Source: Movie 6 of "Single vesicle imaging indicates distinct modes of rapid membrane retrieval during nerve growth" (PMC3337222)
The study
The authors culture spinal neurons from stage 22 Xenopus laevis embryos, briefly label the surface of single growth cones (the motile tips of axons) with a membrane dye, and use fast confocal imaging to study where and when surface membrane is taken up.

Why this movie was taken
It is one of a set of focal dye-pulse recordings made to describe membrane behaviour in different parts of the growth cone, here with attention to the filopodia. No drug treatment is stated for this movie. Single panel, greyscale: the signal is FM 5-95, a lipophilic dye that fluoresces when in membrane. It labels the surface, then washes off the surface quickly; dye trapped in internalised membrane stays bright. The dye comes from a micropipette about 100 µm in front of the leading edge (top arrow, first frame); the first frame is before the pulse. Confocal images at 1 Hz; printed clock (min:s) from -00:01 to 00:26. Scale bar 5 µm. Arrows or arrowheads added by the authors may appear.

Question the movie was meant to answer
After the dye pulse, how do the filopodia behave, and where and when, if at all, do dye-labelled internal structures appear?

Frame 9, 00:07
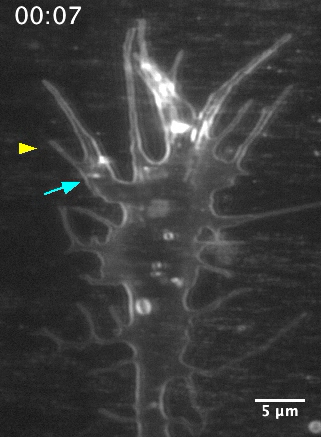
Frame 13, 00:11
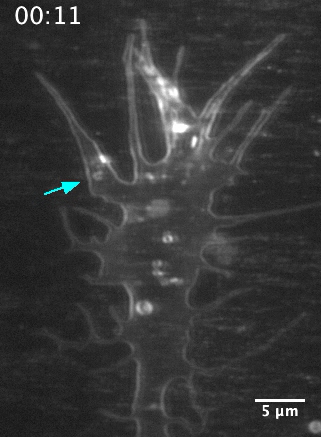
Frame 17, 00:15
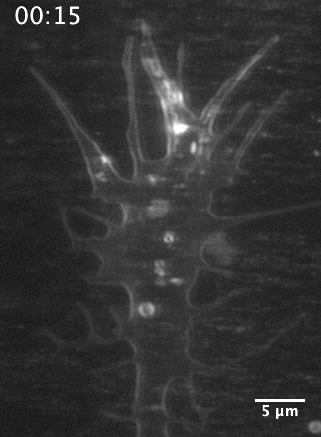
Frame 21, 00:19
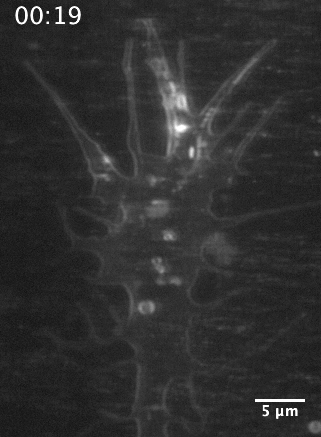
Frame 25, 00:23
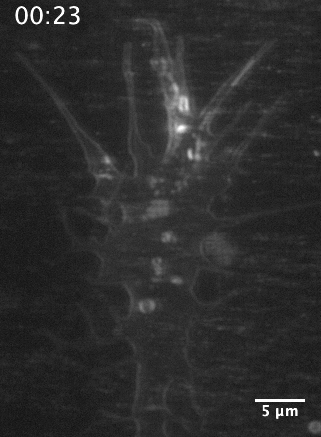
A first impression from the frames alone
Filopodial merging is followed within seconds by a dye-retaining compartment at the convergence point. Seen: two flank filopodia pair between frames 6 and 7. Small profiles appear in the web by frame 8, and a compact bright body by frame 9, before the third filopodium joins at frame 12. The body becomes a ring near frame 13 and keeps its contrast while open shaft and axon outlines fade. Known: FM dye persists in membrane closed off from the medium, so large compartments can retain it. Inference: filopodial zipping may itself build the endocytic cup, with shafts as walls and veil as floor, rather than a ruffle folding over. Sheltered dye between adhering shafts is the main alternative.

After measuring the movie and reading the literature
Merging filopodia with dye-retaining bodies: the paper's own finding
In one filmed event, two thin protrusions of a nerve growth cone merged and about two seconds later a dye-holding body was visible near their base, as the authors themselves report and count; the added idea that the merging shafts form the walls of one large cup is not supported by the pixels.

The growth cone was briefly painted with a membrane dye that leaves open surface quickly and lingers in enclosed membrane. The first reader saw two side filopodia merge and a dye-holding compartment appear at their base, and proposed that the zipping shafts build a single endocytic cup.

What cannot be tested comes first. This movie has no surface quencher, fluid marker or z-sections, so internalisation and cause are both inferred, from one event in one growth cone.

The sequence is real. Two filopodia become one between frames 6 and 7. Small profiles are in the web by frame 8, a compact body at frame 9, and the third filopodium joins only at frame 12. By peak signal the body keeps 86% from frame 13 to 28, against 49% for an open shaft. By integrated signal the gap is smaller, 63% against 48%.

The ring is not secure. A test that finds the lumen of a central vacuole in every frame finds one here in frame 13 only. The object starts as several spots, becomes a lumpy patch about 1.2 by 0.9 µm, splits into lobes and ends as a flat bar. A cluster of vesicles or short tubules fits better than one compartment.

The cup mechanism fits poorly. The V between the merging shafts lies about 3.6 µm away. A 1.5 µm notch in the lateral margin, only 1.0 to 1.5 µm away, closes over frames 3 to 6, just before the first profiles. Retained profiles also form at the central base, where a gap closes without a marked merger. A later line links margin and body, so an open fold remains possible.

In other movies, puncta follow the marked contact in 2 of 2 untreated dye movies (4 and 8) and 0 of 1 with cytochalasin D (10); none of those contacts is a filopodial merger. A cup-like ring appears in none of five opened. Movie 1 shows puncta on dorsal ridges.

The paper reports this event. Figure 5A shows it, and the text counts vesicles with 23 of 35 fusions, so 12 had none. Figure 6A shows vesicles after a lamellipodial contact near a filopodial base, a close match to the notch. The proposed mechanism resembles the macrophage tentpole model, described and disputed in PMC8355319.

Verdict: timing confirmed, better dye retention than open membrane confirmed but modest, ring not confirmed, cup unsupported. The core finding is the authors' own.

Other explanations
1) Closure of the marginal notch or a fold of the lateral margin as the local trigger (paper's Fig. 3A and 6A modes): about 45% as trigger, compatible with the vesicle cluster. For: notch closes frames 3-6, looped margin frames 7-8, 1.0-1.5 µm away; Fig. 6A shows a lamellipodial contact near a filopodial base giving several vesicles. Against: the filopodia swing at the same moment; n = 1. 
2) Dye sheltered in a surface-connected fold or ventral cleft: about 20%. For: line from margin to body, final flat bar, modest integrated retention, streaky dyed substrate with a weak streak at rows 175-178 left of the cell. Against: the body moves about 1 µm with the web, so it is not a fixed streak. 
3) Pre-existing compartment filled late through a neck: about 10%. For: central vacuoles brighten frames 5-7 and the paper says dye-labelled vacuoles rarely represent internalised compartments. Against: nothing discrete there at frames 5-6 although the web membrane was labelled. 
4) One macropinosome-like cup walled by filopodial shafts: about 5%. For: size about 1 µm, near the bases. Against: no persistent lumen, 3.6 µm from the zipping V, formed before the third filopodium joined, several profiles first.

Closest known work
PMC3337222 (source, opened): same movie, event and claim, counted; it calls the product several small vesicles (<0.5 µm), which the pixels favour over one compartment. PMC8355319 (opened): in macrophages about 88% of quantified macropinosomes formed by collision of ruffles with nearby membrane; it also describes, and contrasts itself with, the 'tentpole' model in which filopodia-like actin spikes with veil between them cross or twist to close a macropinosome, close to the reader's mechanism but in another cell type. The tentpole paper itself was not found by search and not opened. PMC7616836 and PMC7614961 (abstracts only, not opened): cups in Dictyostelium. My searches found no paper on filopodial zipping building a cup in growth cones. Left as new: only the untested cup idea, plus a small note that a nearer marginal notch closed first in this example.

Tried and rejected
Frame jump at 6-7: rejected, correlation in an annotation-free area is flat (0.976). Global drift: <=0.3 px per frame. Saturation of the body: no. Fixed substrate streak: body moves with the web. Ring: fails except one frame, with vacuoles as positive controls; a first ring search ran to its window edges and was discarded. Body values before frame 8 in a check are contaminated by the margin and unused. The late-peak list in a check mixes outlines with puncta, so is not a count of endocytic events. The central-base box in a check (41% kept from frame 13) has moving content and is not used as a retention comparison. Peak-only retention overstated the effect; integrated values are now given beside it.

